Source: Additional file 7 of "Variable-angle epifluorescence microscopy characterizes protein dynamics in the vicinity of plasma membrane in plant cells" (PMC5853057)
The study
The authors apply variable-angle epifluorescence microscopy (VAEM), in which a laser enters at a steep, sub-critical angle and lights only a thin layer near the coverslip, to intact Arabidopsis seedlings. They use it to film organelles, the cytoskeleton and membrane proteins close to the plasma membrane.

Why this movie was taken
It is part of the basic description of the cytoskeleton under VAEM. A seedling carries GFP-fABD2 (35S promoter), the actin-binding domain of fimbrin 2 fused to GFP, which labels actin filaments (white on black). No treatment is mentioned. Seedlings were 4 to 5 days old. The text cites the movie alongside a figure of elongated hypocotyl epidermal cells, but the tissue in this file is not stated. Single panel, one channel, 100 frames. Exposure was generally 100 ms; related figures use 200 ms between frames, but the interval and scale of this file are not given.

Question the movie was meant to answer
How are actin filaments arranged near the plasma membrane, and what, if anything, changes in them over time?

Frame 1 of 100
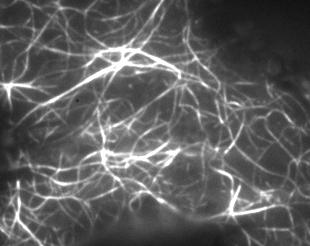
The actin here lies in the cortical cytoplasm, the thin layer that in a mature epidermal cell is squeezed between the plasma membrane and the large vacuole. GFP-fABD2 binds along the sides of filaments, so a brighter strand generally means more filaments packed together. In other work on plant cells, single filaments in this layer grow quickly, are cut by ADF/cofilin and are gathered into bundles by villins and fimbrins, while myosin XI motors haul organelles along the bundles and can bend or drag the actin itself. The movie asks how much of this remodelling occurs in untreated cells.

At the start, the actin forms an open, mixed network. Thick bundles arch, branch and merge across the upper centre, and several converge on bright star-like nodes, perhaps where bundles are tethered or dive deeper into the cytoplasm. Fainter, often curved strands, probably single filaments or very thin bundles, fill the spaces between them. The strands share no strong common axis, and their curls and sharp kinks suggest attachment or pulling, though one frame cannot show force. The dark areas at upper right and lower centre probably mark cortex curving out of the lit layer, so their lack of filaments does not prove lack of actin.

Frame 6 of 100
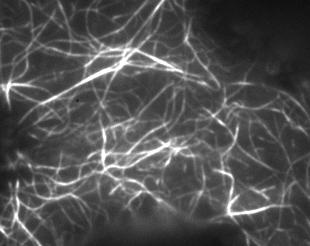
The cortical actin is already rearranging, but unevenly: a few thick bundles and their nodes act as a lasting scaffold while the thinner strands between them are rebuilt. The star-shaped node at the left edge and the long bundle rising from it toward the upper centre barely move. At its other end, the arching bundle loses its hooked tip and straightens, and the diagonal strand and small fan that met it there come away, leaving the diagonal's upper end separate and fainter. This looks like release of a tether or cutting at a junction, probably by ADF/cofilin or myosin pull, though a strand leaving the lit layer would look similar.

Below it, several parallel strands in the central cluster draw together into one straighter bundle, consistent with sideways zippering by crosslinkers such as villin or fimbrin. Toward the right, looped strands are replaced by a long arch. Whether that arch grew or was swept into place cannot be told here.

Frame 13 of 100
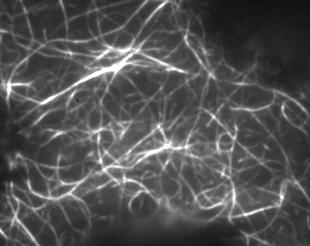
The thin actin keeps turning over around a scaffold that mostly holds, and it now curls into closed loops. On the right, a faint U-shaped strand beside an upright bundle closes into a small ring that persists to the end of this interval. A larger loop forms below it, near the bright elbow. Filaments may be buckling under myosin pull, or wrapping a plastid or other organelle, as actin baskets do in other plant cells; no organelle is labelled here to decide.

The scaffold is not permanent either. The hooked bundle rising from that elbow loses its hook and lines up with a thin strand running to the ring, while the elbow itself dims, suggesting loss or redistribution of filaments. The right arm of the upper arch also loses its frayed far end. Above the central node, the steep parallel strands give way to a sparse crisscross of thin ones, while the left star node and long bundle stay put, which argues against whole-cell drift.

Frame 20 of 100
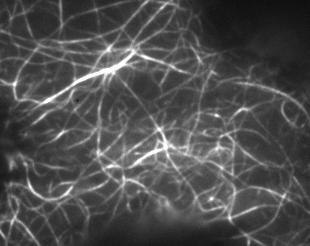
The thin actin is now forming a direct link between two parts of the scaffold. A faint diagonal strand below the thick upper bundle comes to reach the tip of the central node by about the middle of the interval, then stands out as a straight line that continues beyond the node toward the lower loop. Growth along an existing track, or capture and straightening by crosslinkers or myosin pull, could each produce this. Its straightness suggests tension but does not prove it, while the older crisscross around it thins out.

Connections are lost elsewhere: the junction right of the upper arch comes apart, and the curved bundle at lower left loses its continuity toward the centre, consistent with severing or unbundling. On the right, the small ring lasts most of the interval before becoming distorted, and a new arch reaches the former elbow.

The left star node, which I had called stationary, now shifts inward, loses its side arm and becomes a simple bend, so even these anchor-like points are remodelled. The long thick bundle still holds its place.

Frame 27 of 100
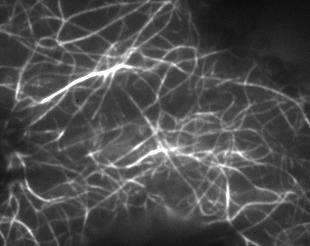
Even the thickest bundle now changes partners. Its lower shaft stays put, but about halfway through the interval its upper end stops turning up toward the top junction and bends outward to the right, leaving several thinner strands where the thick tip had been. Bundles are held by reversible crosslinks, so part of this one probably unzipped and its filaments paired with a neighbour. Severing, or motor-driven pull on the tip, could also contribute.

To the right of the central node, the steep strand and curled tangle disappear. In their place, strands run outward from the node and converge with new fine diagonals on a bright junction above the elbow, while the upright bundle between them straightens and brightens. Zippering or new growth would both fit. The diagonal link lasts the whole interval and thickens near the node, but its upper end is fading by frame 27, so it gains filaments at one end while weakening at the other.

Elsewhere the small ring on the right vanishes, as does the long upright strand left of the node.

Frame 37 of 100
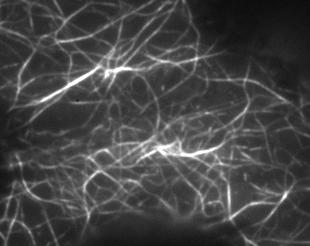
The thickest bundle now comes apart along its length. A small eye opens where its shaft meets the side strands, and by the end there is a gap: the lower shaft points toward the steep strands rising to the top junction, while the other piece keeps a frayed end and its rightward link. Local unzipping followed by severing or motor pull would fit; shrinkage from both new ends would not easily explain the early eye.

The diagonal link into the central node keeps shortening from its upper end, by roughly a third of its length by frame 30, and is broken up by about frame 33. Loss from one end fits disassembly or repeated severing there, though that end could also be sinking out of the lit layer. Beside it, the kinked upright strand exchanges partners: a new left-leaning branch joins it before the old short right-leaning one detaches at about frame 33, leaving a smooth arc. Its lost kink suggests that the old branch had been pulling it sideways.

Right of the node, filaments gather into a thick bundle sweeping up toward the right-hand arch, replacing the route to the junction above the elbow. Bundling and unbundling thus proceed side by side.

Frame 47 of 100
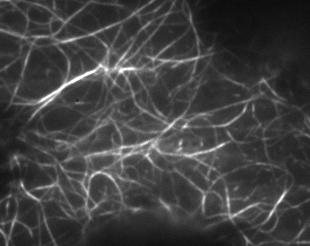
The central actin trades one bundled route for another, so the thick bundle I saw gathering right of the node proves short-lived. Early in the interval it loses its link to the right-hand arch. The arch's lower end joins a looped strand in a sharp hairpin instead, and the bundle left behind dims. Meanwhile a second strand, just left of the smooth arc, lengthens down from the upper bundle, crosses the arc and meets a short new diagonal by about frame 41. The arc's own lower half then fades, cutting its link to the node, while the diagonal reaches the node from above and by frames 46–47 forms a continuous, brightening track from the node's left side up to the right. Growth or sliding followed by capture at the crossing would fit the meeting, and zippering of parallel strands the later brightening.

A short spur on the old bundle is replaced by isolated pieces in the last frames, consistent with severing, although the rest could lie outside the lit layer.

At lower left, the angular bend rounds into a smooth arch. The thick upper shaft holds its place, but thin strands now cross its gap, so that break is not a clean separation.

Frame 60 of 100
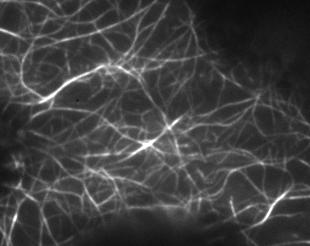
The actin network now repairs one break and concentrates filaments at another crossing. The thick upper bundle closes its gap: the rightward piece beyond the break frays, then strands there gather into a curve that bends down and, by the end, runs straight to the upper end of the central track. The shaft was therefore a place to rejoin, probably by crosslinkers capturing neighbouring strands, with tension perhaps straightening the link.

The central track first pulls its parallel strands together, then brightens into a compact, star-like node as new side strands meet it. Local gathering fits zippering or myosin-driven convergence; overlap of crossing bundles could add to the brightness. A new steep strand appears below the track's upper end and persists, while the old rightward bundle breaks up from its far end inward, consistent with severing and disassembly.

At lower left, the smooth arch flattens into an angular tangle, so these curves are transient shapes. The large loop at lower right loses its left side to a winding strand, while its right limb lingers faintly.

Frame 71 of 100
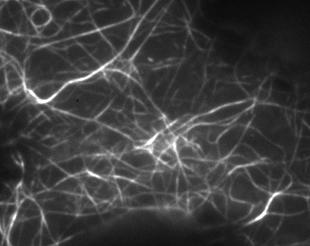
The thick upper bundle switches partners again: its shaft loses the bright shoulder leading to the central track and by frames 66–67 runs smoothly into the steep strands toward the top. The older link survives as a thinner curve, so filaments were probably shared out by unzipping and re-zippering rather than the whole bundle moving. At its other end, the side strand rising from the shaft brightens. The arched strand beneath loses its hooked end and straightens into a direct line to the central node, as if drawn taut or captured by crosslinkers.

The compact central star proves short-lived. Its track first links with a strand to the left, then shortens from that side from frame 67, while side strands reorganise into an open mesh with a second bright hub. Severing, unbundling and motor pull could all contribute.

A new ring closes near the top left by about frame 65, curling up from strands that crossed there, and then keeps its size. It may encircle an organelle, though a self-crosslinked, curled bundle would look the same.

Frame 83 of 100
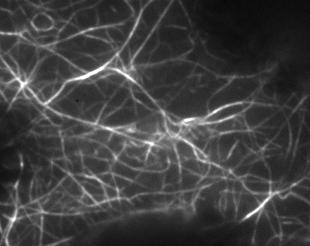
The actin now builds a long connection across the cell cortex, from the central node to the bright bundle at lower right. Two short, frayed strands beside the node lengthen side by side by frame 75, meet older strands beyond them by frame 77, and then form one continuous diagonal. The sequence suggests filament growth or sliding followed by end-to-side capture and crosslinking. As it joins, the lower-right elbow straightens, as if pulled into line.

A curved strand that fed this junction kinks, detaches and is left as a short isolated piece by frame 83, consistent with severing. Above it, the two arching bundles zipper together at their node end into a compact bright segment but stay apart farther out.

The thick upper bundle again shares filaments with its shoulder, which brightens, so its recent switch was reversible. Its lower bend thins as a star-like crossing re-forms at the left, probably as filaments redistribute. The ring stays closed at nearly the same diameter while it drifts slightly and, at the end, flattens, so it is neither contracting nor expanding.

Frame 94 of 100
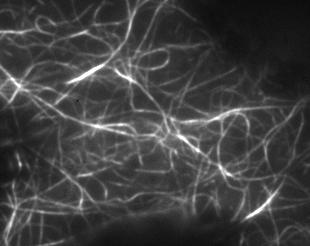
The cortical actin now consolidates into fewer bundles while breaking the links between them. To the right of the central node, the two arching bundles zipper outward from their joined end, nearly touching by frame 89 and forming one bundle by frame 92. The compact bright segment fades as they merge, so its filaments may have slid or spread along the bundle. The diagonal beside the node likewise absorbs its side strand and brightens, but its long connection to the lower-right bundle is lost by the end; its outer end continues instead into a thin curved strand.

The thick upper shaft loses its lower bend from frame 87, then separates from its shoulder, leaving a bright rod that ends abruptly below but still runs on smoothly into the strand rising to the top junction. Unzipping, severing or motor pull could explain the losses; the rod survives with one partner of its former three.

The top-left ring distorts and opens into a hook, favouring a curled bundle over a tight organelle basket. Near the top junction, a strand curls into a new loop from about frame 87, probably by buckling or bending under motor pull.

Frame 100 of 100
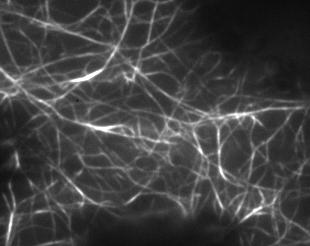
The cortical actin undoes much of its recent consolidation and rewires around the right-hand bundle, so that phase was brief. The bright diagonal beside the central node holds until about frame 97, then bows and thins, while a steep strand beside it brightens by the end into a link up to the horizontal bundle. That bundle loses its strong route to the node and joins oblique strands from the upper centre instead. Unzipping and recapture by crosslinkers would explain this exchange. The upright bundle below loses its elbow's side arm and straightens, as though released from a sideways pull, while the neighbouring hook tightens, then opens into a short spur.

The actin across the whole field changes more per frame here, and in the last step about as much as in five or six earlier ones. The recording probably skipped time, so this is not good evidence of faster remodelling, and the order of events within that step is unknown.

At lower right, the bright bundle kinks and splays, consistent with unbundling. The upper rod survives and regains a link toward the left node, and a long strand from the upper left joins the bundle above it, while its former shoulder shrinks to a small hook and both nearby loops disappear. Across the movie, this untreated cell thus keeps a bundled network whose individual connections, even thick ones, are temporary.

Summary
Cortical actin in this cell works as a bundled scaffold with temporary connections. GFP-fABD2 marks filaments; in other plant work, villins and fimbrins bundle them, severing disassembles them and myosin XI forces buckle them (PMC13280191). None of these proteins is labelled here, so their roles are inferred. Times are frame numbers because the interval is unknown, and it may be uneven: the last step (99 to 100) changes the whole field about as much as five or six ordinary frames, so time was probably skipped.

At frame 1, thick bundles and star-like nodes stand among finer, curved strands. By frame 20 the thin strands have largely been rebuilt, and a straight link reaches the central node, while the thick upper shaft stays put. That link shortens from its upper end and is gone by about frame 33. The shaft changes partners around frame 24, opens a gap by frame 37, reconnects by frame 60 and joins the steep strands by frames 66–67. The central filaments swap one track for another by frame 47, gather into a compact node by frame 60 and open into a mesh by frame 71. A long diagonal forms by frame 77 and is lost by frame 94. Two arching bundles merge by frame 92, then rewire by frame 100.

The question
The movie answers partly. Near the plasma membrane, actin forms an open, mixed network with only weak common alignment: bundles branch and meet at bright nodes, with thinner strands between (frames 1, 20 and 47). Over time, thin strands appear, curl and vanish (frames 6–20), while bundles join, split and exchange partners (frames 27–60 and 83–100). The upper shaft outlasts most connections, but its junctions and finally its shape change (frames 71–100). The network persists while its wiring turns over. The field dims by about a third by frame 45, probably by bleaching, so only local brightness changes are informative. Rates and lengths cannot be given without interval and scale, and growth, sliding and movement out of the lit layer often look alike.

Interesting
1. Some bundle positions outlast their connections. The lower bend of the upper shaft stays in nearly the same place through frame 71, and the lower-right elbow through frame 47, while attached strands change. These may be membrane or ER anchoring sites; NET3C binds actin and, with VAP27, ties the ER to the plasma membrane (PMC12127668). Both sit beside dark areas, so bundles may instead simply leave the lit layer there. Confidence is moderate for the persistence, low for the cause. Co-imaging NET3C or VAP27 with actin, and repeating in mutants, would test it.

2. Actin closes into rings that later open or disappear. The top-left ring closes by about frame 65, keeps nearly the same diameter to frame 83 and becomes a hook by frame 94. Its steady size would suit wrapping around an organelle, but its opening into a hook suits a curled bundle slightly better; confidence is low. Plastid autofluorescence and organelle markers would help, as would myosin xi mutants.

3. Bundles often straighten when they gain or lose a partner, as near frames 77 and 100, suggesting tension in the network; near frame 37 a strand loses a kink when a side branch detaches. Confidence is moderate for the shape change, low for force. Laser cutting should make tense bundles recoil; myosin inhibition should weaken this. Fimbrin-based probes can themselves bundle actin and slow organelles, and Lifeact fusions are not neutral either (PMC5368923), so more than one probe is needed.

